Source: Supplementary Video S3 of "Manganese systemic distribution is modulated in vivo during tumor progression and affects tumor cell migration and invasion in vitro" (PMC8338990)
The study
The authors study manganese in tumor progression, in tumor-bearing mice and in cultured tumor cells. In culture they test whether manganese (MnCl2) and sulfated glycosaminoglycans such as heparin influence how tumor cells migrate.

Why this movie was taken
It is one of four time lapses of scratch-wound assays on Lewis lung carcinoma (LLC, mouse) cells: control, brief MnCl2 pretreatment, heparin alone, and MnCl2 pretreatment followed by heparin. This one is heparin alone: unfractionated bovine heparin (0.1 ng/mL, a dose without anticoagulant activity) is in the medium during migration. The cell layer was scratched with a pipette tip, rinsed and filmed. Single panel, transmitted-light greyscale, no fluorescent marker; the wound is the gap between the upper and lower cell sheets. The methods give one image every 2 min for 24 h, but the file holds only about 480 distinct frames, so the exact span is unsure. No clock or scale bar is visible in the supplied frames.

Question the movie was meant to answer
How do LLC cells move into a wound in the presence of heparin, singly or collectively, and how fast?

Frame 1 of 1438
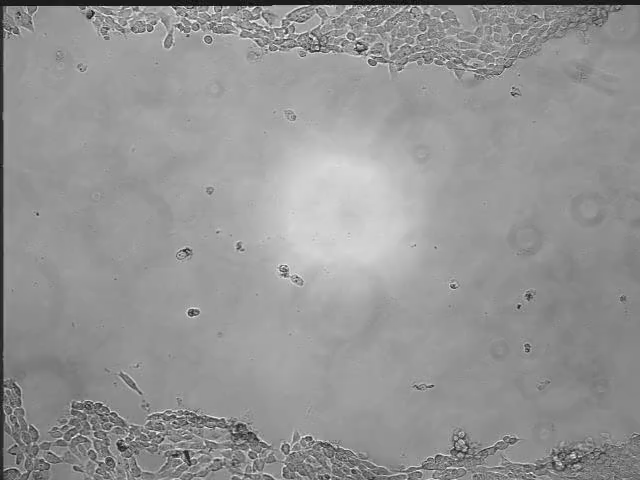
Lewis lung carcinoma cells, a mouse tumor line of epithelial origin, form two facing sheets that have just lost their neighbours to the pipette tip. A cell with a free edge can polarise: Rac-driven actin assembly pushes out a lamellipodium, integrins grip the substrate, and myosin pulls the rear forward. Whether such cells advance as a sheet or scatter depends largely on how firmly they hold each other. Heparin, a highly sulfated polysaccharide, could shift that balance by binding growth factors and matrix proteins or by competing with the cells' own heparan sulfate; at this low dose, any such effect is a hypothesis that needs the control movie for comparison.

At present the cells have barely begun to respond. Both margins are ragged, with compact, rounded or polygonal cells packed side by side, and clumps along the lower edge are probably cells rolled up by the scratch. A few margin cells on the upper sheet already extend pointed protrusions into the gap, and one spindle-shaped cell lies detached ahead of the lower sheet, either left behind by the scratch or an early migrant. The sheets contain holes, so cell contacts are incomplete. The small, dark, granular bodies in the wound are probably dislodged or dying cells.

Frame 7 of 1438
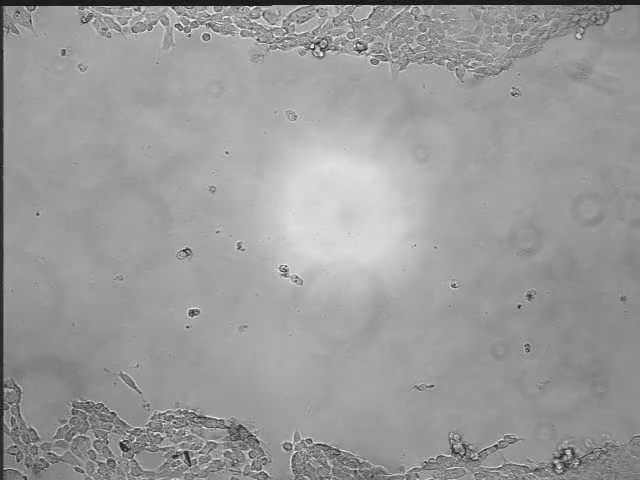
Over these first minutes the LLC cells rearrange their contacts and protrusions without moving either wound margin forward. In the lower sheet, a narrow cleft opens from under one to nearly two cell diameters, mostly at the very start, as the cells on its two sides draw apart. Such a fast start suits elastic recoil after the scratch; actomyosin tension pulling on weak junctions or poorly anchored cells could add to it. It fits the incomplete cohesion noted earlier.

On the upper margin, the drop-shaped cell toward one end of the sheet broadens its rounded tip into a fan, probably an actin-driven lamellipodium gripping the substrate. Farther along, a second cell pushes out as a teardrop while still attached. Protrusion is therefore starting in individual edge cells, not along a coordinated front.

The detached spindle cell stays put, which favours a cell left behind over an early migrant. The clumps also shift and loosen, and small bodies appear in the wound, probably drifting or settling debris. None of this can yet be credited to heparin.

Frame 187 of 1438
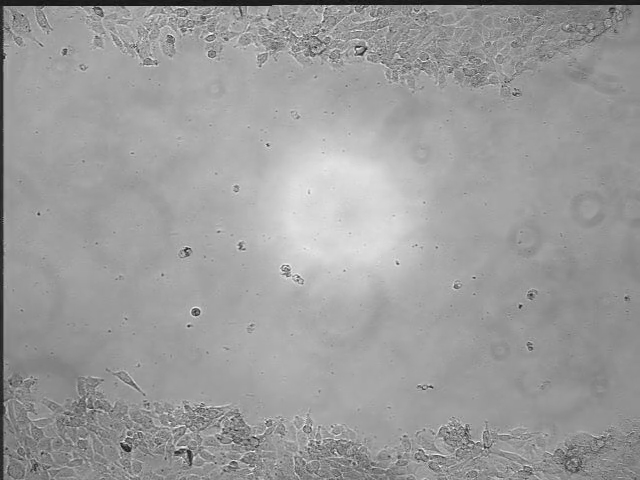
The LLC cells have moved from loosening to spreading: they flatten, fill the holes within their own sheets, and begin to inch into the wound. The cleft in the lower sheet, which was widening earlier, is now bridged by cells entering from both sides, so that separation was temporary. Spreading and crawling probably do most of this, as actin-driven protrusions and new integrin adhesions let each cell cover more area; division may add a little. The clumps also flatten, suggesting that some of their cells survived and are reattaching.

Advance is uneven and modest, roughly one to three cell widths, fastest where the lower margin had been indented. Neighbours catch up with the first teardrop-shaped cells, yet the front stays fringed with individual protrusions, and cells at one end of the upper sheet stand partly apart. This looks like loosely collective movement. The detached spindle cell rounds up midway, then re-elongates in place: alive, but not migrating.

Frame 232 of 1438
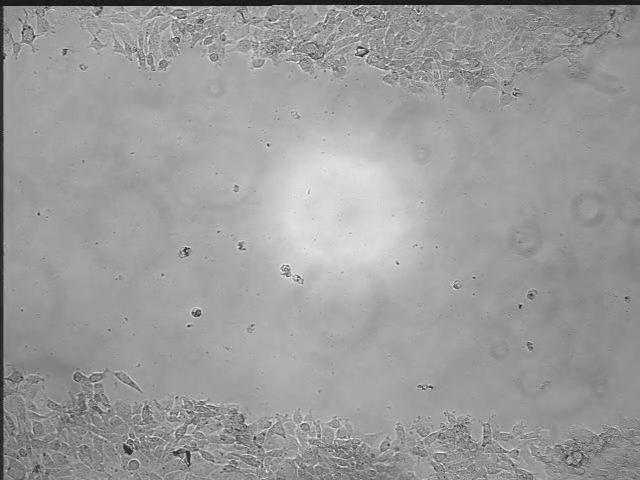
The LLC cells keep creeping into the wound as two loosely joined fronts, advancing by roughly half a cell to one cell width where they move most. Stationary debris in the gap gives a fixed reference, so this is true displacement. On the upper margin, one drop-shaped cell draws in its narrow neck and broadens into a rounded fan, while neighbours push out their own lobes and points. Each front cell probably runs its own actin protrusion and adhesion cycle, with followers and weak junctions keeping the line roughly together.

In the lower sheet, cells near the detached spindle cell stretch toward it until they touch or nearly touch it. It shortens and thickens but scarcely moves, so the sheet is reaching it. The loose cells at one end of the upper sheet change shape and shift wound-ward but do not scatter into the gap. This supports loosely collective movement; whether heparin contributes still requires the control.

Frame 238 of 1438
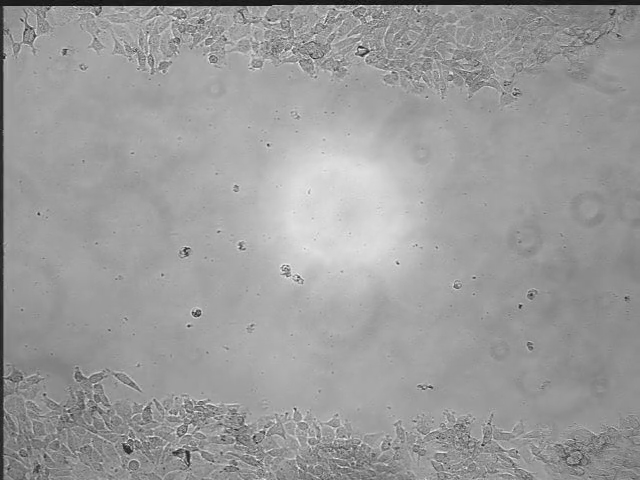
The LLC edge cells rework their protrusions, but neither front measurably advances over this short interval, probably only a few minutes. At the lower margin, the rounded cell beside the detached spindle cell becomes more pointed toward the wound, and farther along the same edge a narrow upright cell draws out a thin tip into the gap. On the upper margin, a rounded cell flattens into a more angular shape. Actin can extend or withdraw an edge within minutes, whereas moving the cell body also needs new adhesions to hold, myosin to pull and the rear to release, so shape is expected to change before position does.

These changes are not synchronised between neighbours, which again points to cells protruding individually within a loosely connected front. The spindle cell stays in place, and no cell breaks away. A shadow that briefly crosses the gap is out of focus, probably floating material rather than a migrating cell.

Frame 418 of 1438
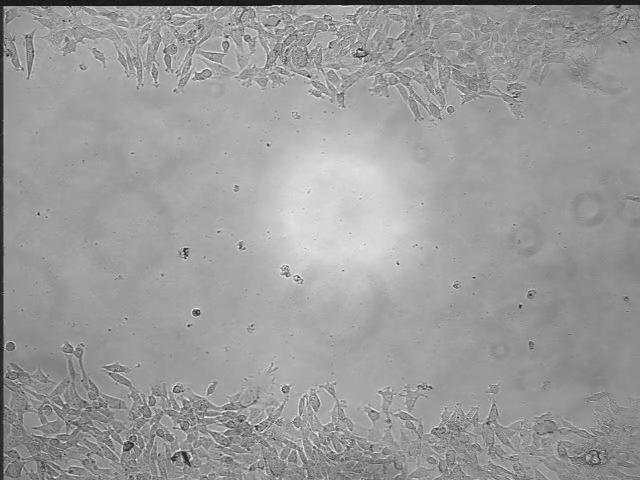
The LLC cells shift from spreading to directed crawling. Both fronts gain roughly two cell widths against the stationary debris, probably over two to three hours. Formerly compact edge cells stretch into spindles and teardrops pointing into the wound, the shape expected when actin protrusion at the front outpaces myosin-driven release at the rear.

Followers trail behind these tips in short strings, and new gaps open within the margins, partly reversing the earlier filling. The cells are therefore pulling past one another through limited contacts, probably because their junctions are weak. Most tips remain linked to cells behind, but several cells now stand alone: some near one end of the upper sheet, a small round cell beside the upper tips, and rounded or drop-shaped cells just ahead of the lower margin. This is a loose collective with some single-cell behaviour.

Beside the spindle cell, one lower-margin cell lets go of its neighbour, rounds up and spreads again as a fan within roughly an hour. No second cell appears, so this was a temporary loss of grip rather than a division. The spindle cell itself hardly moves as neighbours pass it. Without the control, heparin's role remains open.

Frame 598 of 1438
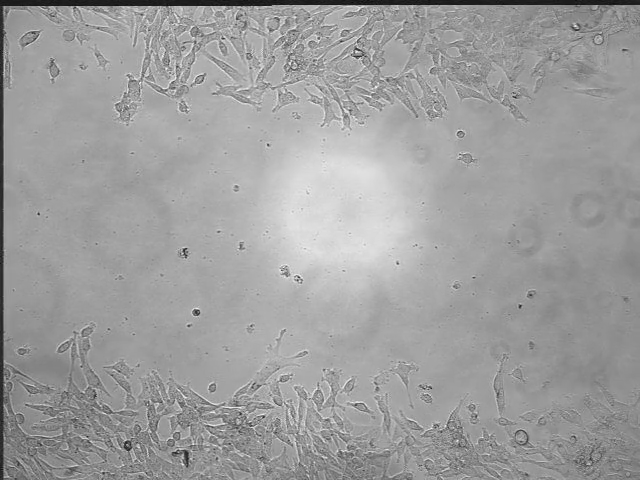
The LLC fronts now loosen into strands, and more cells leave them, so migration is shifting from loosely collective toward partly single-cell. At the tips of the upper sheet, a leading cell stretches, breaks from the cell behind it and crawls into the gap. The cell behind shortens at once into a small rounded body, as sudden release of tension would cause. The leader turns compact, then spreads with spiky protrusions beside a small round cell that was already free, so these two are not sisters from one division. It ends two to three cell lengths ahead of its former neighbours.

Elsewhere upper-sheet cells trail in chains joined by thin processes, and gaps widen behind them. In the lower sheet, a broad cell grows into a long, forked projection. Another fans out at the front while dragging a thin tail, as expected when adhesions release slowly at the rear, and several small cells around it come loose singly, rounding and spreading in turn. Contact-mediated traction probably outruns weak junctions here.

Advance stays uneven: some tips gain one or two cell widths, while others hardly move, over probably two to three hours. The wound remains wide, and heparin's contribution is still untested.

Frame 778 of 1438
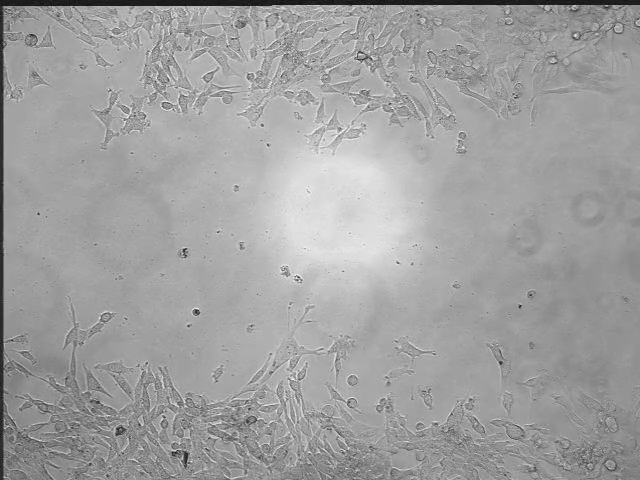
The LLC fronts now advance mainly as small linked groups, while the lone cell in the wound stops migrating and divides. That cell elongates, then rounds into a smooth sphere, stays so for roughly one to one and a half hours, and cleaves into two bodies beside its small round companion. Cells entering mitosis normally dismantle their focal adhesions (PMC9106588), so its rounding was preparation for division rather than failing adhesion or death. Leaving the sheet has not stopped it proliferating.

At the middle of the upper margin, a trio fans sideways, stretches into the gap, then draws back together with followers as an island mostly detached from the sheet. The clump toward one end also spreads and separates, after one of its cells briefly rounds up. Touching neighbours probably anchor each other while their protrusions compete over direction, so much of the motion turns sideways.

In the lower sheet, the forked cell pulls its body forward and touches a neighbour with a side branch, while the fan-shaped cell sheds its trailing tail and advances alone, as rear release would allow. Leading tips gain about one cell length, yet other stretches barely move. Heparin's role remains open.

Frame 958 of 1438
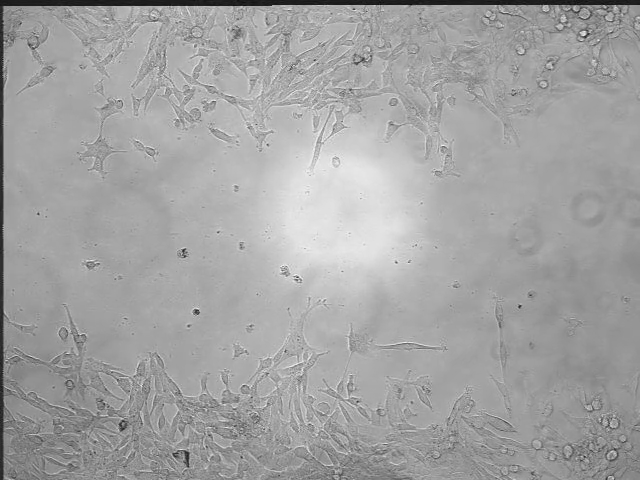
The LLC cells keep advancing through stretched strands while several of them divide. The two daughters of the lone cell regain contact with upper-sheet tips and spread; one probably becomes the spindle now lying at that tip. Two round cells at the lower margin and two at the far end of the upper sheet each split into pairs, and the lower daughters elongate again. Much of the rounding therefore reflects mitosis, although some round cells do not split here and could be poorly attached or dying.

At the middle of the upper margin, a small cell crawls past its group, detaches, rounds up, briefly puts out short protrusions and becomes a smooth sphere. The leader behind it draws into a long spindle, still tethered by its tail, so its front adhesions probably hold while its rear releases slowly. At one end, a clump resolves into a broad, many-armed cell or tight group and a separate spindle.

In the lower sheet, one cell elongates parallel to the wound while others line up end to end. The leading cell of one long strand stretches out, breaks from the cell behind and shortens into a compact cell lying free in the gap. Leading tips gain about one cell length.

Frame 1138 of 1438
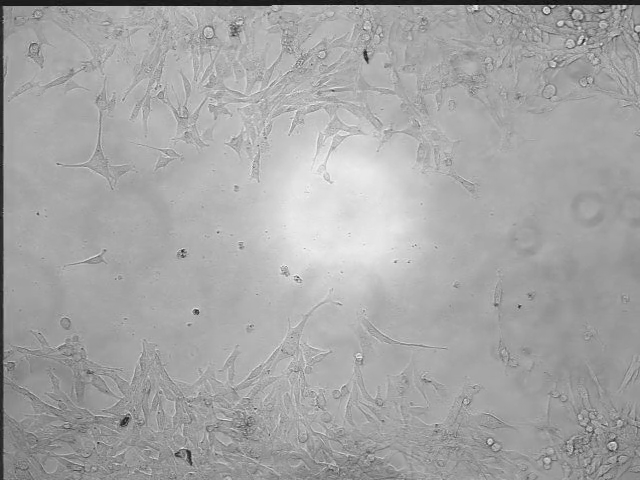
The LLC cells now re-form contacts at their leading tips, so detachment from the front is reversible. At the middle of the upper margin, the small sphere that had broken away splits into two smaller bodies early in this interval, so it had rounded for division. The pair comes back alongside the former group, and at least one daughter touches a neighbour, elongates and ends at that strand's tip. Division thus supplies a new leader. Cells there also join sideways into an open, arched network. Transient adhesions and long processes probably keep this loose collective connected as cells pull past one another.

The many-armed cell toward one end keeps a few long arms and a tether to the sheet, as though its protrusions had been pruned. In the lower sheet, the forked tip resolves into one curved leading process, while one long strand pulls apart and another shortens.

The leading cell that had broken from the lower strand survives: it spreads from a compact body into a spindle, though it barely gains ground. Leading tips gain at most about one cell length, probably over two to three hours, and the wound remains open.

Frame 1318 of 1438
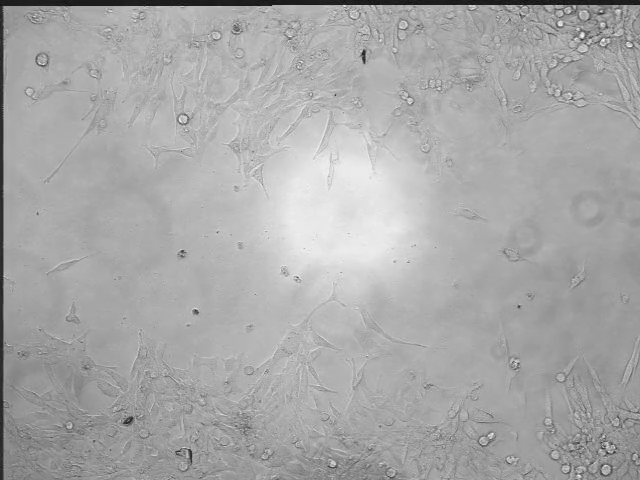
The LLC cells now gain ground mostly by individual escape, while linked leaders advance little or retreat. Toward one end of the upper margin, the many-armed cell collapses its side arms within minutes, straightens and is drawn back toward the sheet, leaving one long process in the wound. A neighbouring cell that had shared its arms rounds up against it. Front adhesions probably gave way before the tether did, so contacts can reverse migration as well as guide it.

Farther along, the spindle leading the upper-sheet strand snaps its tail, crawls nearly three initial cell diameters in about an hour, then stalls, rounds up and spreads again without dividing. At mid-margin, the rejoined small cell stretches into a spindle and separates again. Another spindle ahead of the lower sheet crawls farther in.

The curved leading process of the lower sheet and the spread edge of its neighbour come within about one cell diameter, outlining an arch, but firm contact is not resolved. Rounded cells increase within both sheets and do not share one fate: one in the upper sheet splits into a pair, while another blebs vigorously, as in a disturbed division or a dying cell. The wound stays wide, and heparin's effect is unresolved without the control.

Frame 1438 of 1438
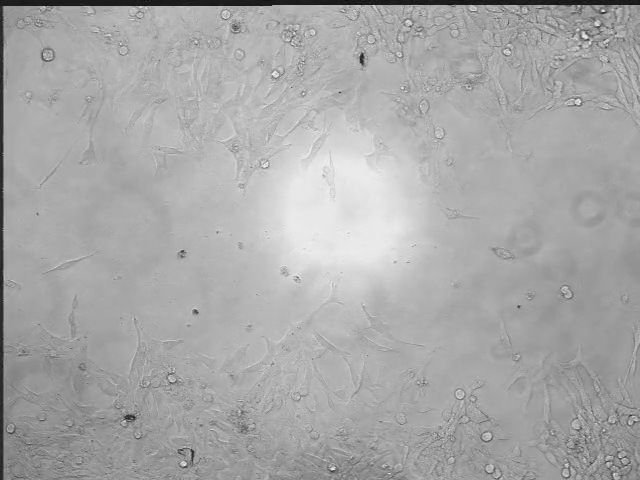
In this last interval, the LLC cells keep changing shape and contacts but gain little ground. On the upper margin, a triangular leader withdraws its protrusion and stays rounded beside its strand. This could be adhesion loss or entry into mitosis, when cells normally loosen their grip.

Two more rounded cells divide. A large round cell in the upper sheet cleaves after roughly an hour as a sphere, and a lone crawler in the wound rounds up and becomes a pair only at the very end. Neither pair has spread.

Contacts still shift easily. In the lower sheet, the neighbour draws its edge back from the curved process, so the gap between them widens. The cell that had rounded up against the many-armed leader re-extends from the sheet and spreads into a small fan, while the leader's long process thins until its link to the sheet is hard to follow; it may be a separating spindle or a torn-off piece. The mid-margin spindle, with a small round body at its side, advances only slightly.

The wound ends open, after slow, loosely collective migration with intermittent single-cell escape and continuing division. Whether heparin shaped this needs the control.

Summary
Times are approximate, assuming the file spans 16–24 h. LLC cells enter the wound by cycles of actin-driven protrusion, integrin adhesion and rear retraction, processes inferred here from cell shape. Neighbours stay connected through weak, changing contacts. Through frame 232 (about 2.5–4 h), compact cells spread, filled most holes in their sheets and advanced as ragged fronts. By frame 418 (5–7 h), edge cells had become spindles and teardrops pointing into the wound, gaps reopened behind them and a few cells stood alone. By frame 598 (7–10 h), chains and long processes carried the advance, and leading cells were breaking free. From about frame 766 (8.5–13 h), clear divisions appear, first in a lone cell in the gap and then in both sheets; daughters spread again and could rejoin strand tips. Through frame 958 (11–16 h), linked leaders kept stretching forward. Afterwards, contacts formed and broke, some leaders retracted, and the main strand tips gained little. Rounded cells increased in both sheets. The wound stayed open.

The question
The movie answers it partly. In heparin, LLC cells migrate as a loose collective that becomes more strand-like, with intermittent single-cell escape. Frame 232 shows the ragged connected fronts, frame 598 the strands and early detached cells, frame 958 the tethered leaders, and frame 1438 several isolated spindles. Advance is slow and uneven: leading tips move roughly 7–14 initial cell diameters overall, or about half a diameter per hour, and slow after frame 958. A freed leader can briefly go faster, nearly three diameters in about an hour (frames 1192–1258). Uncovered area falls by roughly two-fifths, mostly in the first half. Without a scale bar or certain span, absolute speed cannot be given.

In the authors' single control film, the margins are still compact and continuous at frame 418, but streaming spindles follow by frame 958 and a few lone spindles by the end. Strands and escape are therefore not unique to heparin. The heparin cells loosen and spread sooner, then slow, whereas control coverage grows almost evenly. With one field each, different image contrast and dim late frames, this is a lead, not proof of a heparin effect.

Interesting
First, rounding has more than one cause. The lone cell divides at frame 766 and the small mid-margin cell near frame 970, yet a lower-margin cell (frames 256–322) and a freed upper leader (frames 1258–1318) round up and spread again undivided. The latter may reflect lost contact, tension release or poor matrix. I am confident of the two outcomes, not of the cause of the second. Live adhesion and cell-cycle reporters, on plain versus fibronectin-coated dishes, would test it.

Second, compact cells become spindles joined by thin processes (frames 232–958). This could be reversible mesenchymal-like plasticity, or simply release from crowding; the control cells also do it, later. I am confident of the shape change, not of an altered cell state. Staining E-cadherin and vimentin at edge and interior, and replating at different densities, would help.

Third, rounded cells accumulate, first at one end of both sheets (frame 958), then more widely (frame 1438), as advance slows. At least eight rounded cells split into pairs, so mitosis explains part of it; one blebs heavily (frames 1252–1267) and may be dying. The link to slowing is a guess. Histone-reporter imaging with a caspase dye, and a proliferation block, would separate these.

